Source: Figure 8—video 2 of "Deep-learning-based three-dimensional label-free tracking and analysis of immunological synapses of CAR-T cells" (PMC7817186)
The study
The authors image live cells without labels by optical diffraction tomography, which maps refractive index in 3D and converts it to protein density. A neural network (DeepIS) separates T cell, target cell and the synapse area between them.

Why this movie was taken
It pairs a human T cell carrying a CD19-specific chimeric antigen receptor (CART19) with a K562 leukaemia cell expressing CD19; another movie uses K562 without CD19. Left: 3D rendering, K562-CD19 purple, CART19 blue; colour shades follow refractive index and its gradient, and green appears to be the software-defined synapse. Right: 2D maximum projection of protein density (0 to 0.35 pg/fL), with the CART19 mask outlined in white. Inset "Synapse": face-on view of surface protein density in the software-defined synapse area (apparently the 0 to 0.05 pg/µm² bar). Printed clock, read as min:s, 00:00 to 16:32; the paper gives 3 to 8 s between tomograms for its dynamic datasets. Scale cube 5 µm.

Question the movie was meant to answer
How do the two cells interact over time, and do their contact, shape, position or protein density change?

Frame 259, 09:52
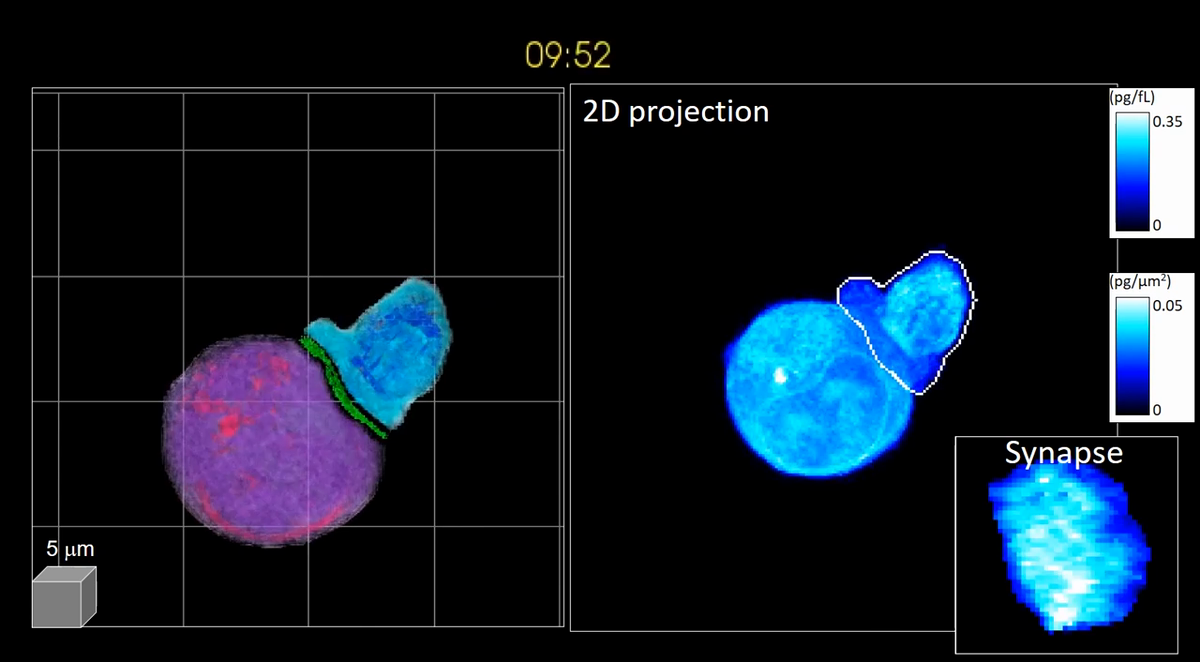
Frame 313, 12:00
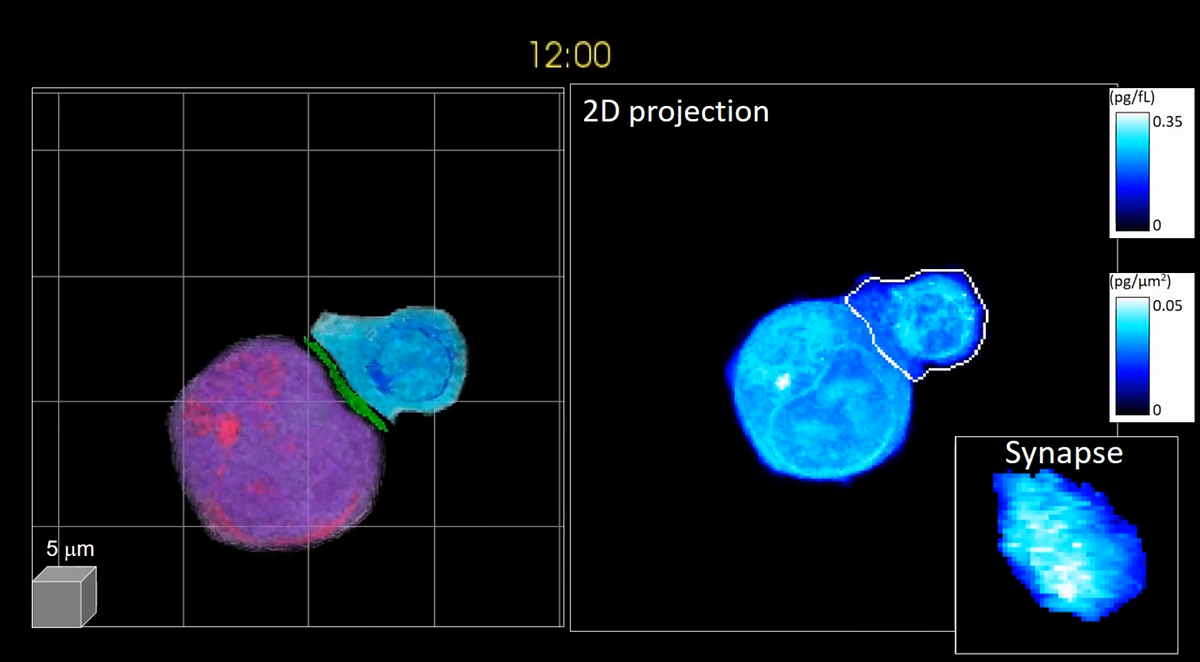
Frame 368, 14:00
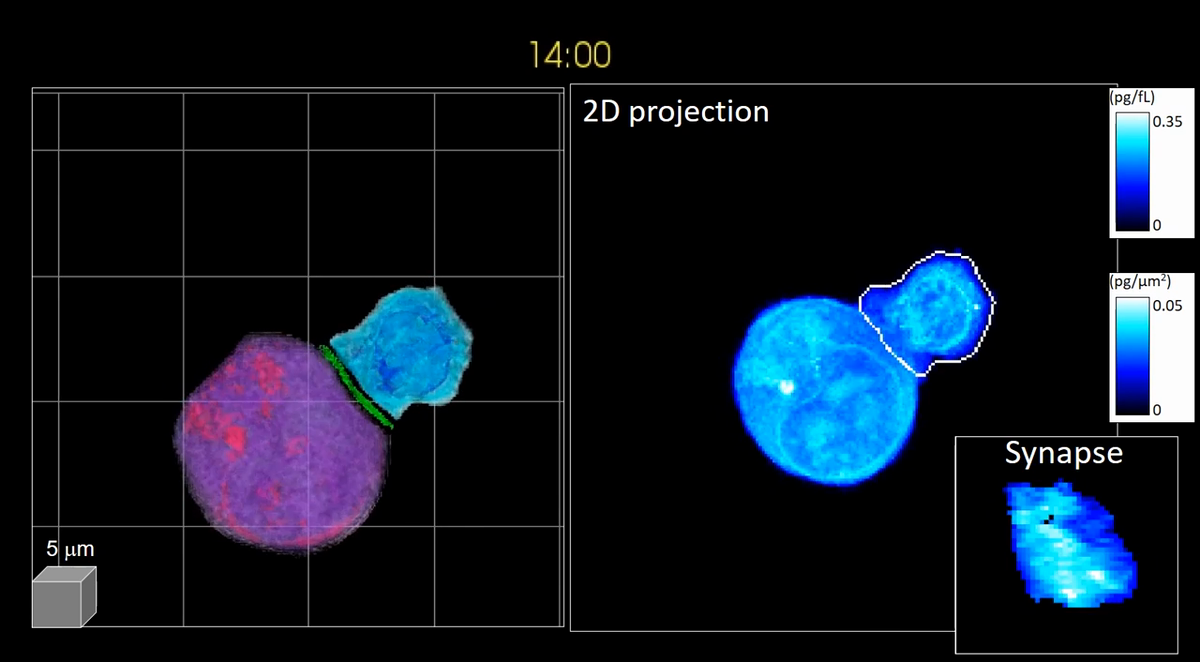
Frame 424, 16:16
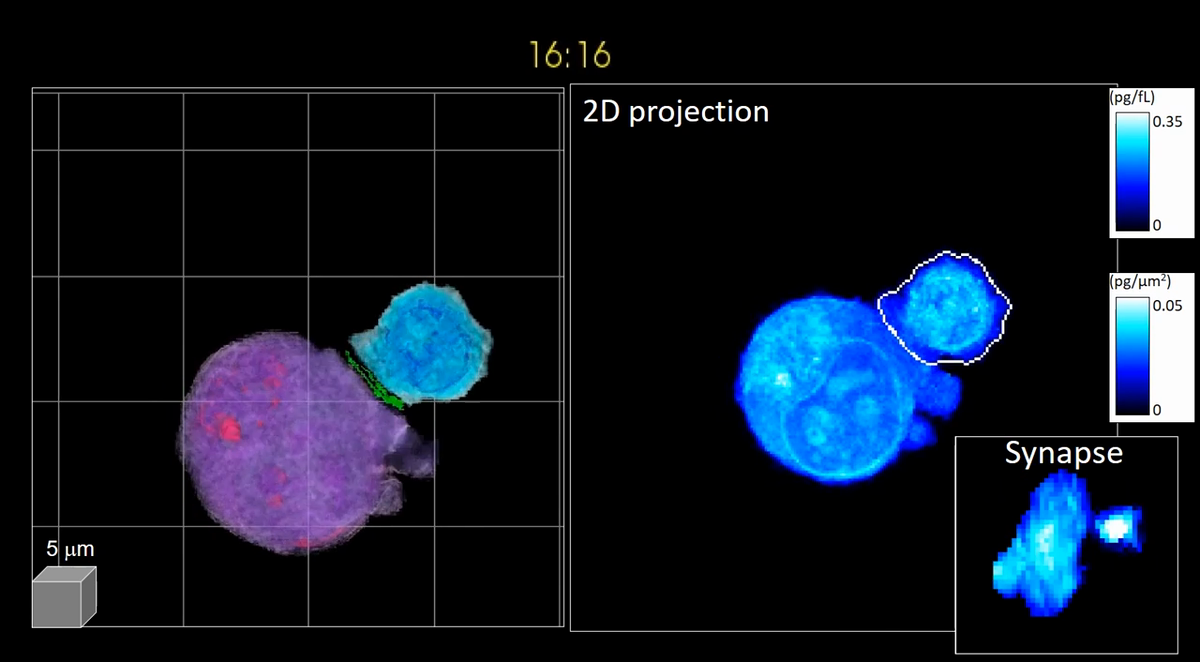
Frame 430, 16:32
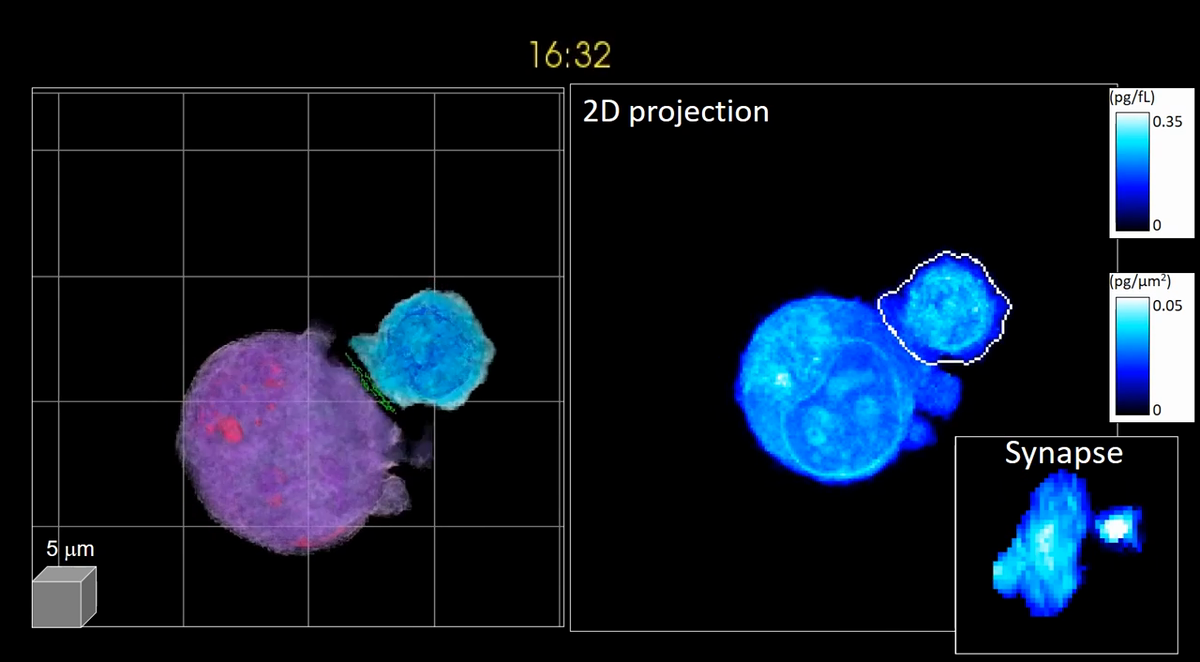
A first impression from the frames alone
The target becomes more dilute throughout before any bleb is seen, then stops. Seen: in the protein projection the target interior fades from about 13:52 at both near and far sides. A bleb is first visible at about 14:24, and the fading levels off by about 14:45 (earlier notes estimate about 10% in total). The T cell in the same image keeps its density, so a display change is unlikely. Known: perforin-type pores cause ion and water entry and can be repaired. Inference: a brief permeability event, followed by resealing or osmotic balance, came before the cortex failed. Interior density could then give a label-free onset time for the hit, earlier than shape. Water entry and protein leakage are not separated.

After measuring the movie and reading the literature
One attacked cancer cell dilutes before visible blebbing
In the one killing event that could be measured, the leukaemia cell held by a CAR-T cell looked slightly larger and about 5% more dilute over roughly half a minute before its first membrane bulge showed in the projected image, and it settled about 9% below its starting density.

This rests on one target cell in one movie. Volume in z, true dry mass, permeability and a second kill could not be tested: none of five other movies opened has a usable density projection, and render colour was too unsteady to stand in.

The fading itself is real. Read through the movie's own colour bar, the K562-CD19 interior holds at 0.234 pg/fL, scatter 0.0004, until 13:44, begins to fall by 13:52 and settles near 0.213 around 15:00, a loss of about 9%. The CAR-T cell varies by at most 2% and recovers; the background stays at zero. Tracking the drifting target gives the fall in every band from synapse to far side, in nucleus and cytoplasm, with no visible front.

The order holds in projection. No bleb is measurable through 14:08, when density is already down 3.2%; a trace appears at 14:16 and a clear bleb by 14:24 to 14:32. A bleb above or below the body could be hidden, and the 3D rendering is unsettled then.

The first reader could not separate water entry from leakage. The outline leans towards water: as density fell 6%, projected area rose 7%, and their product stayed within about 1% of baseline. From frames 180 to 358 similar area changes moved density by less than 1%, which speaks against flattening. Some results pull the other way. Growth was uneven, with some edges not moving out; area began rising slightly before density fell; a spherical mass estimate drifts up 4%; and a slow 4% density fall earlier in the movie came without swelling. I therefore put swelling at about 0.6.

Later, as the bleb grows, the body shrinks nearly to its old area while staying dilute, so mass seems to have left it: into the bleb, by leakage, or only apparently, through overlap or height change. The plateau is not evidence of resealing. That the T cell opened a pore is untested; timing, about eight minutes after contact, and the bleb beside the synapse are its only support.

The paper reports apoptotic blebbing about 9 min after contact. Figure 8 and its supplement stop their plots at 300 s or earlier, and none gives target volume, density or mass; Figure 8e holds uncommented late snapshots. The nearest result opened, interferometry of T-cell killing, shows 20-60% mass loss over hours and could not measure density. What is left as new is the seconds-scale order in one cell. Volume, mean density and mass from the original tomograms would settle it.

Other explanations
1) Early protein leakage as main cause: against, area x density stays flat while density first falls 6%; likely only later; about 0.1. 2) Flattening or height change with missing-cone or max-projection bias: for, only xy is visible, growth is uneven and density drifted once without swelling; against, similar area changes at frames 180 to 358 gave under 1%; about 0.18. 3) Spontaneous or light-induced swelling unrelated to the CAR: with n = 1 and no matched control it is not excluded; it shares the swelling, not the cause; about 0.05 to 0.1. 4) Display, illumination or focus change: against, T cell changes by at most 2% and recovers, background constant; under 0.03. 5) Mask or ROI artefact: against, drift-tracked patches show the fall; under 0.03. Separately, on order: a bleb above or below the body could hide in the projection, and the 3D render changes texture at frames 371 to 377; about 0.2. It would undo the order, not the dilution.

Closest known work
Nearest opened: PMC3720853 (passages), label-free interferometry of T cells killing targets. Same: optical mass as a killing readout. Differs: mass falls 20-60% over 1-4 h at 2-5 min sampling, and density could not be measured. Left as new: the order within tens of seconds, dilution with area gain before a visible bleb, in one cell. Not opened, listing or abstract only: PMC3269420 (holographic phase reports early volume regulation in excitotoxic neuron death); PMC10657445 (swelling activates NINJ1 in regulated necrosis); PMC8410835 (CTL cause reversible perforin-dependent pores); PMC7732746 (relative nuclear and cytoplasmic densities are robust); Lopez 2013 Blood on transient perforin pores, seen only as a citation in PMC7505973.

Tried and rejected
Looked for a dilution front from the synapse: none resolved at 8 s sampling; the furthest band is among the earliest. Tried render colour as a density proxy in other movies: in the main movie red pixels fall from 2285 to about 400, but earlier values range from 1200 to 3100 and brightness jumps elsewhere, so it cannot test repetition. First combined script gave no output and was rewritten (then 18, 19).

